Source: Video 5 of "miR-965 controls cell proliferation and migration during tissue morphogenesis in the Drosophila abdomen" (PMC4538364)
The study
The authors ask what the microRNA miR-965 does in the histoblasts, the small diploid precursors of the adult abdominal epidermis, during metamorphosis. They film living pupae of control, miR-965 mutant and rescued genotypes.

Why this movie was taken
It is the control for the later pupal period that the authors call the growth phase. The genotype is esg-GAL4>UAS-cytoplasmic GFP, without the miR-965 mutation. Green: GFP driven by esg-GAL4, marking histoblasts. Red: histone H2-RFP, marking nuclei; big nuclei belong to polyploid larval epidermal cells, small nuclei to histoblasts. Single panel, anterior (A) at top, posterior (P) at bottom. ADHN and PDHN label anterior and posterior dorsal histoblast nests. The pupal case was removed for confocal imaging. The printed clock runs from 16:00:00 to 42:20:00, apparently hours after puparium formation; 159 frames, so about 10 min apart. Scale bar 100 µm.

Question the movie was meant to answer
In a control pupa, how do the histoblast nests and the surrounding larval cells behave over this period, and how fast does any change at the nest edges occur?

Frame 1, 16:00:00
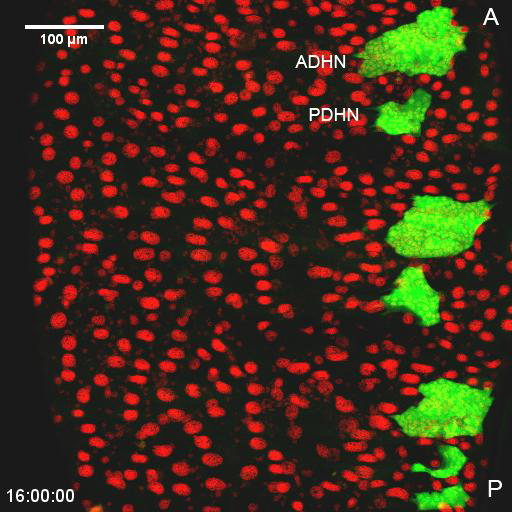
The pupal abdomen is about to replace its skin. Two epidermal populations share one sheet: large polyploid larval epidermal cells, which no longer divide, and nests of small diploid histoblasts that will build the adult epidermis. From other work, histoblasts divide three times without growth in the first 8 h after pupariation, then grow, cycle progressively more slowly and invade the larval epithelium (PMC2672598). Larval cells meanwhile constrict, leave the sheet basally and die, so the epithelium stays sealed. Expansion therefore needs both histoblast proliferation and larval cell removal. This control sets the normal pace of that exchange, against which loss of miR-965 can be judged.

At 16 h, replacement has barely begun here. The esg-driven GFP marks compact islands packed with small cells, while H2-RFP shows large larval nuclei across the rest of the epidermis. In each of three successive segments the anterior nest, about 130–145 µm wide where it is fully in view, exceeds the posterior one, and a strip of larval cells some 10–20 µm wide still separates them, narrowest in the second segment. Larval nuclei sit right against the nest borders. Posterior nests have concave edges and pointed corners, probably because they are fitted between large larval neighbours or starting to push among them. One frame cannot show whether any border is moving or any larval cell is leaving.

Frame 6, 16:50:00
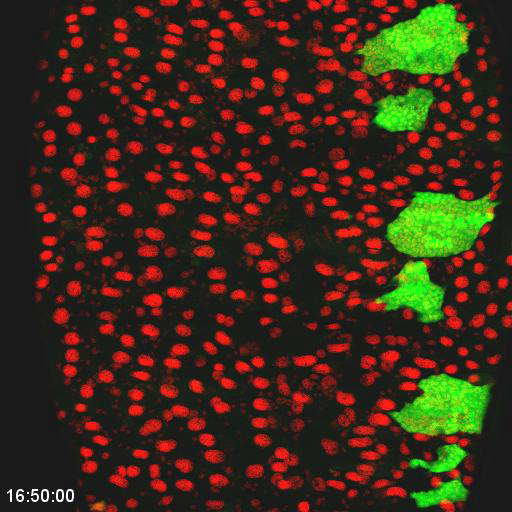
The posterior nests are beginning to remodel their borders locally, while most of the larval epidermis stays in place. In the first segment's PDHN, histoblasts partly fill the notch facing the ADHN, and the crescent-shaped posterior nest of the third segment becomes shallower and fuller. The second PDHN instead draws one corner out among larval cells, by roughly 10 µm in 50 min. The larval nuclei keep their relative positions as the whole field drifts slightly, so that drift should not be read as nest advance.

These changes favour the earlier idea that concave edges are held by larval neighbours. A notch could fill when a larval cell there shrinks or is extruded, or when histoblasts push or crawl in; I cannot follow a single larval nucleus out of the sheet to decide. The ADHN outlines change little and larval cells still separate the nests, so replacement remains patchy and slow rather than a uniform front.

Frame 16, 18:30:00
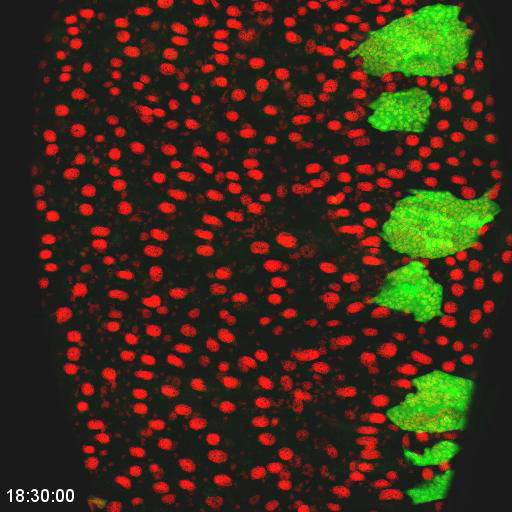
The posterior nests keep expanding mainly by filling their concave flanks. In the second PDHN, the corner drawn out earlier gains almost nothing relative to its larval neighbours, but histoblasts fill in beside it, turning a spiky nest into a broad, fuller one. The first PDHN also squares off and widens slightly. The change accumulates gradually over 100 min. This fits histoblasts occupying space as larval cells at a border shrink or yield, though large larval nuclei remain beside the advancing flank, so local rearrangement without cell loss is also possible.

The first two ADHNs advance only a few micrometres beyond the drift of nearby larval nuclei. The third ADHN's straight outer edge retreats, but that is where the pupa curves out of view, so it is not nest shrinkage. Some dim nuclei in this segment fade from view; they probably lie below the epidermis and are not evidence of extrusion. Larval cells still cover most of the surface.

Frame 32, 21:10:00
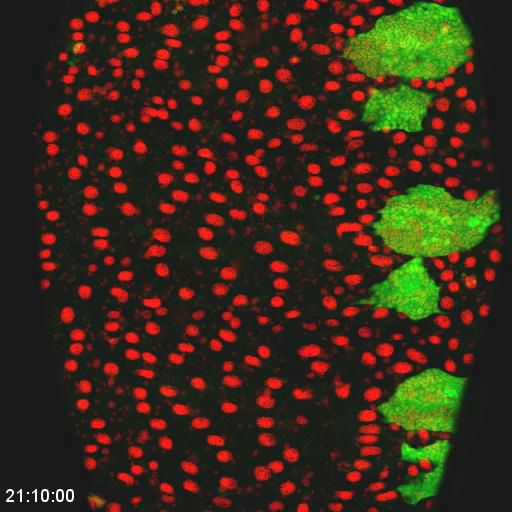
The histoblast nests are now replacing larval cells at several borders, and for the first time one larval cell is a likely loss. The third ADHN fills its anterior notch and turns convex within about 80 min. A large larval nucleus at the mouth of that notch narrows, fades and is gone within about 30 min, near 19:00, while its neighbour persists. This favours local extrusion with histoblasts closing the gap, although H2-RFP cannot show the cell leaving basally.

The third PDHN's crescent joins the small island just posterior to it, which is probably part of the same nest. The joined nest now bends around a few larval cells, where another larval nucleus had separated the two pieces.

The second PDHN becomes spiky again. Its drawn-out corner gains roughly 10–15 µm on the neighbouring larval nucleus, and another corner almost meets the ADHN. The smoothing reported earlier was therefore not one-way: leading corners probably probe between larval cells, and the flanks fill in as those cells yield. The first ADHN rounds out. The second advances by roughly 11 µm toward the larval field, and the larval nuclei just ahead shift about 5–10 µm the same way while those farther off drift slightly in the opposite direction, so larval cells are already being locally displaced or crowded at this front.

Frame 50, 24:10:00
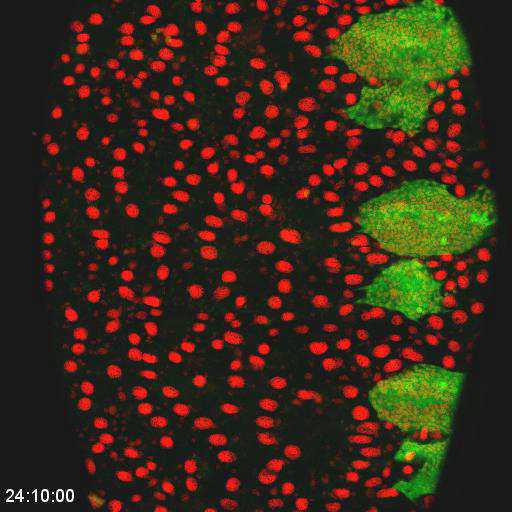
The histoblasts have eliminated the first larval barrier between nests: the first segment's ADHN and PDHN approach gradually and meet along the middle of their border by about 23:40. Larval nuclei remain at both ends of the seam, so the strip was probably broken by local loss or displacement of larval cells, with histoblasts sealing behind. This PDHN also spreads into the larval field, roughly 10 µm beyond the shift of neighbouring larval nuclei. Its uneven, weaker GFP there may mean that spreading cells flatten, but depth could contribute.

In the second segment, the PDHN fills in beside its pointed corners and becomes rounded again, supporting the probe-and-fill idea. Its near-contact with the ADHN was not consolidated; a dark gap still separates them. In the third PDHN's notch, one of two large larval nuclei comes to overlap the GFP of the histoblasts and shrinks to a compact bright body that is still present at 24:10. That cell is probably being overgrown while it leaves the sheet; its neighbour stays intact in the notch.

The first two ADHN fronts gain about 15–20 µm. Away from the nests, the larval epidermis keeps its arrangement, so replacement still depends on contact at nest borders.

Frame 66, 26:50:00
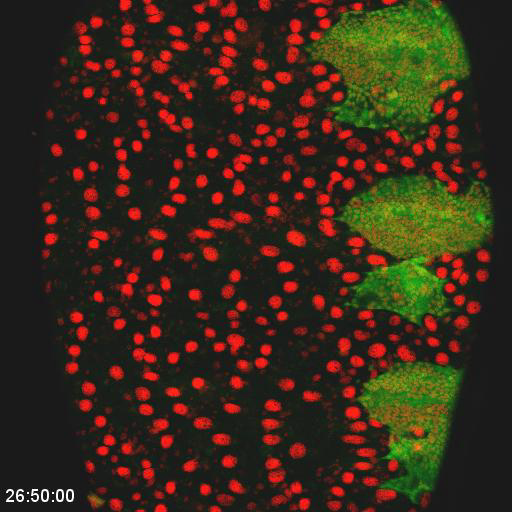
The histoblast nests now merge segment by segment. In the first segment the narrow contact broadens until ADHN and PDHN form one field, notched only where larval cells persist at the seam's ends. In the third, the nests join around 26:00, leaving a larval nucleus enclosed by histoblasts. That cell has been surrounded before it is lost, so encirclement can precede extrusion. The condensed body over the third PDHN's notch is also gone by about 24:50. The second PDHN's anterior tip makes a narrow contact with its ADHN at about 24:50, and this one holds.

The first two ADHNs also advance into the larval field by nearly 30 µm. Ahead of the first, larval nuclei shift about 15–30 µm with the front; ahead of the second they shift only about 10 µm, less than half the front's gain. Nuclei farther out barely move. Histoblasts are therefore displacing or crowding larval neighbours as well as replacing them, in different proportion at each front. Proliferation, spreading or crawling could supply this push. At the first PDHN's leading margin, uneven GFP and spiky edges suggest spreading, motile cells.

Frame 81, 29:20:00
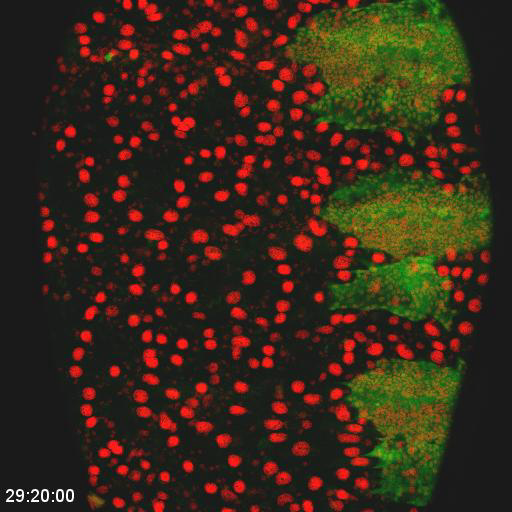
The histoblasts are now both consolidating the fused nests and compressing the larval epidermis ahead of them. In the third segment, the larval nucleus surrounded at 26:50 disappears by roughly 28:00, and histoblasts occupy its place. That supports extrusion after encirclement, although basal exit is not visible. The same PDHN then fills its notch as the larval nucleus there drops out of view. The second ADHN–PDHN contact widens into a seam, so this bridge has held.

The leading tips in the first two segments advance toward the larval field by about 20–25 µm in 150 min, gradually. Beside the second ADHN's tip, a larval nucleus is displaced ahead of the front while several farther out move toward it, so their spacing shrinks. Larval cells are probably being squeezed by advancing histoblasts while also contracting, moving or losing neighbours; H2-RFP alone cannot separate these. Larval belts still separate the segments.

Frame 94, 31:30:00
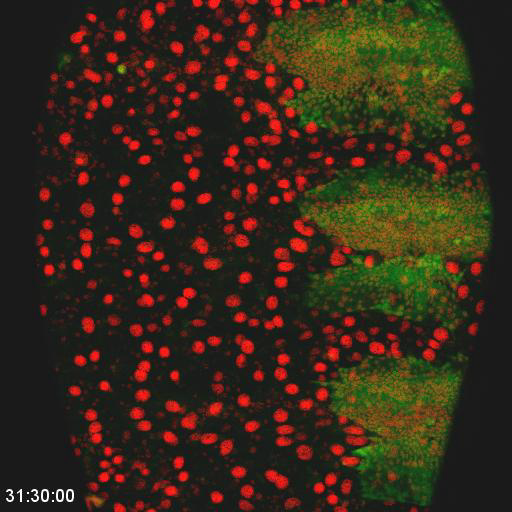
The histoblasts are now pressing their fronts forward while clearing larval cells trapped at the seams, and the larval sheet ahead begins to slide posteriorly. In the second segment, the PDHN spreads toward the midline as the larval cluster at that end of its seam with the ADHN thins from about nine nuclei to about five, too many to be drift alone. At the seam's flank end, histoblasts wrap around another larval nucleus, which persists, so this may be a second case of encirclement before loss.

The leading tips advance steadily, by roughly 20–40 µm in 130 min. Around the first ADHN, larval nuclei move ahead of the front but less than it does. Those wedged between the third ADHN and PDHN barely move as both nests pass them, so displacement alone cannot account for the advance. Well ahead of the fronts, larval nuclei shift about 10–15 µm toward the posterior while the nests hardly do, so this is movement within the epithelium rather than drift of the pupa. In other work larval cells crawl posteriorly on lamellipodia before turning dorsally (PMC3314956); that could be starting here.

The larval belt between the first two segments also holds fewer nuclei, probably through extrusion, though some may have shifted or sunk from focus. The belt behind the second segment changes little, so clearance remains locally timed.

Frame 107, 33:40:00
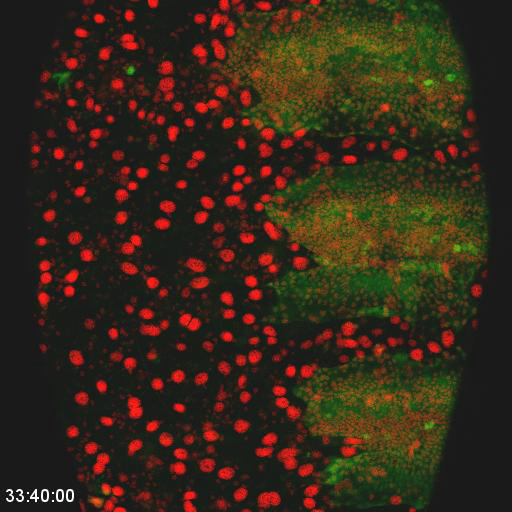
The histoblasts are closing the last gaps within each segment while the larval sheet ahead of them slides posteriorly. In the second segment, the larval nucleus wrapped at the seam's flank end persists until about 33:00, then fades, and histoblasts occupy its site. A nucleus near the inner seam is also lost, so ADHN and PDHN now join along most of their border. This again supports encirclement before extrusion, though basal exit is unseen. Two elongated larval nuclei still resist between the third segment's nests.

The fronts gain roughly 35–55 µm in 130 min; the second segment's roughly doubles its earlier pace, while the first and third change little. They point toward the dorsal midline, since the opposite edge of the nests curves down the flank. Larval nuclei just ahead of the second PDHN move almost as far as its front. Deeper in the field, the nuclei travel mainly posteriorly, by about 25–40 µm, and hardly toward the midline, while the nests shift only a few micrometres posteriorly. The larval epithelium is thus shearing past the nests, which histoblast pushing toward the midline does not explain; larval cells are known to migrate posteriorly by their own protrusions (PMC3314956), and that probably happens here. The belts between segments still hold many nuclei.

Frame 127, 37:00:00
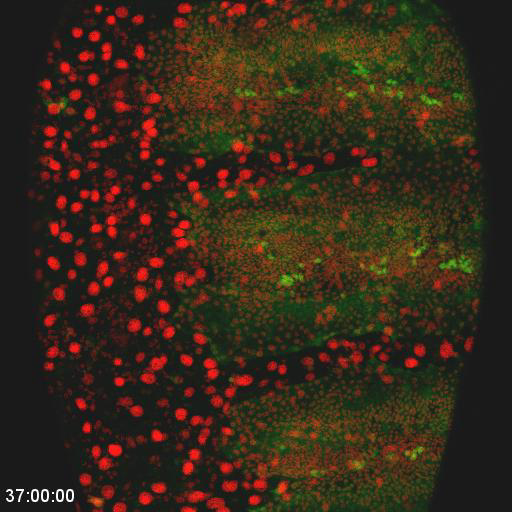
The histoblast fronts are speeding up toward the dorsal midline as the larval sheet ahead compacts. All three gain roughly 75–100 µm in 200 min, with the second segment's front clearly faster after about 35:00. Larval nuclei within some 100 µm of that front move up to 50–90 µm the same way, while those beyond slide mostly posteriorly, by about 25–60 µm. The intervening sheet therefore compacts strongly and larval movement turns from posterior to dorsal near the histoblasts. Other work describes this turn and shows that larval cells crawl and constrict, helping to draw or make room for histoblasts (PMC3314956). Here, pushing by histoblasts remains possible, but extrusion alone cannot move surviving nuclei this far.

Neighbouring segments are also starting to join. The belt behind the first segment pinches off near its flank end by about 34:30, isolating a few larval nuclei that fade or break up by about 36:00; small nuclei now occupy that stretch, although GFP there is weak. The next belt persists. The third segment's notch becomes much shallower.

Brightly GFP-positive cells, few and near the flank at first, now form transverse rows, and the first segment's inner cluster moves at about the pace of the front. They may be cells carried with or beneath the epithelium, possibly adult oenocyte precursors, or histoblasts raising esg-GAL4 activity; these markers cannot distinguish them.

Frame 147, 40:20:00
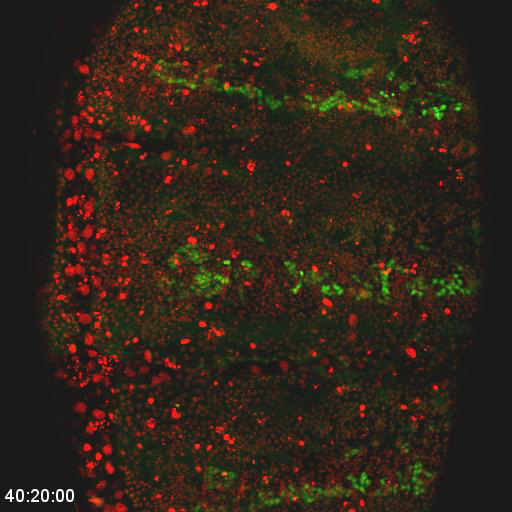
The histoblasts have reached their fastest pace, and the larval epidermis is now a narrow midline strip. The fronts peak near 45 µm/h between about 36:50 and 38:30, then slow. The larval nuclei have stopped sliding posteriorly and those nearest the fronts move some 30–60 µm toward the midline, so the sheet narrows from a broad field to about four nuclei across by 39:10. In the middle segment roughly three quarters of its nuclei persist and pack together, so compaction outpaces loss there. The first inter-segment belt meanwhile loses larval nuclei gradually. By 39:20 small nuclei line the strip's far side too, presumably histoblasts from the opposite flank, supporting the midline reading. From there to 40:20 the strip narrows only modestly.

Within the single 10-min step from 39:10 to 39:20, bright H2-RFP bodies and granule clusters appear over the whole histoblast field and the picture shifts sideways. Such simultaneity, with belt nuclei dimming, suggests that imaging depth or position was reset. The bodies are probably hemocytes carrying larval nuclear debris; fragmenting larval nuclei could add to the clusters within the strip. Belt clearance across this step is therefore uncertain.

The GFP-bright rows become sharper then too, favouring cells beneath the epithelium, perhaps adult oenocytes.

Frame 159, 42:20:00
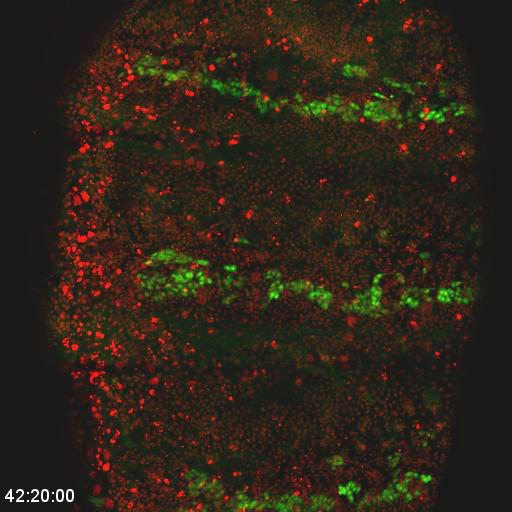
The histoblast fields are now meeting across the dorsal midline as the last larval strip is dismantled. Earlier the strip narrowed mainly by packing its cells together; now it loses them. Large, round larval nuclei still line it at 40:40, then give way over about an hour to smaller bright bodies and granules. By about 41:40, small histoblast nuclei span the middle segment's former strip. The third segment lags: a few large nuclei persist near 42:00, and a thin line of debris-like bodies remains at the end.

This sequence suggests extrusion and fragmentation of larval cells, with histoblasts sealing behind. Scattered bright bodies change position between frames, supporting motile hemocytes, probably carrying larval debris. The belt between the second and third segments also loses most large nuclei gradually, although a few dim ones remain and depth still limits certainty.

The GFP-bright rows thicken, and one cluster bends into a ring, consistent with adult oenocytes organising beneath the epidermis, though these markers cannot identify them.

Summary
The abdomen replaces its epidermis by exchange: small diploid histoblasts expand while large polyploid larval cells are displaced, compacted and removed, with the cell layer apparently staying continuous. At 16:00 each segment has separate anterior and posterior dorsal nests. Until about 21:10 they gain little ground, mostly as posterior nests extend corners and fill concave flanks. ADHN and PDHN meet by about 23:40 in the first segment and 26:00 in the third; the second forms a narrow lasting bridge at about 24:50 and joins along most of its border by 33:40. Larval cells caught at these seams are sometimes surrounded before their nuclei vanish. From about 30:00 to 37:00 the larval sheet ahead slides posteriorly, by as much as about 100 µm near the midline, then turns dorsally. The fronts advance toward the dorsal midline throughout, fastest at about 36–38.5 h, packing larval cells into a strip. The belts between segments clear later and piecemeal. After 40:40 the strip's large nuclei give way to smaller bodies and granules, probably by extrusion and fragmentation. Histoblast nuclei span much of the former strip by 42:20, though debris remains.

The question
The movie answers this clearly for nest and larval-sheet behaviour, partly for rate and mechanism. Nests expand, fuse within segments, then join between segments and across the midline, while larval cells move, crowd and disappear. Change at the edges is gradual and accelerates: roughly 3 µm/h for the second ADHN front at 16:00–21:10, 8 µm/h to 29:20, 16 µm/h to 33:40, about 20–30 µm/h for the ADHN fronts to 37:00, and a peak near 45 µm/h before 38:30. Drift makes the early values approximate, and an imaging reset at 39:20 interrupts the late series. Single seam-cell losses take from about half an hour to a few hours. Frames 21:10, 29:20, 33:40 and 42:20 show this best. Basal extrusion and the driving force remain unseen, and one control pupa cannot show what miR-965 does.

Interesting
1. Late, GFP-bright cells form one transverse row per segment, and one cluster bends into a ring, while most histoblasts dim. Similar rows form in the study's rescue pupa, so they are not peculiar to this animal. They may be adult oenocytes beneath the epidermis, where oenocytes lie in adults (PMC4917198); moderate confidence. An oenocyte marker, depth sections and lineage tracing would test this. The dimming could be reduced esg-GAL4 activity or thinner cells; a membrane marker and a short-lived reporter would separate these.

2. Larval nuclei slide posteriorly past nearly stationary nests before packing toward the midline. The movement is clear; its cause is not shown here. In other work larval cells crawl on lamellipodia, first posteriorly then dorsally, and constrict, and blocking their death leaves migration intact (PMC3314956). Larval cells here probably move actively too, with histoblasts pushing or following. Larval membrane imaging for protrusions, and laser cuts at and ahead of the front, would distinguish these.

3. Larval cells at seams within a segment are surrounded and lost hours before the belts between segments clear. Encirclement may promote extrusion, or segmental position may set timing; other work also finds a row of larval cells at segment boundaries that delaminates late (PMC3314956), which favours position. Low to moderate confidence. A junction marker and caspase sensor, combined with ablating histoblasts around one larval cell, would test whether enclosure triggers loss.

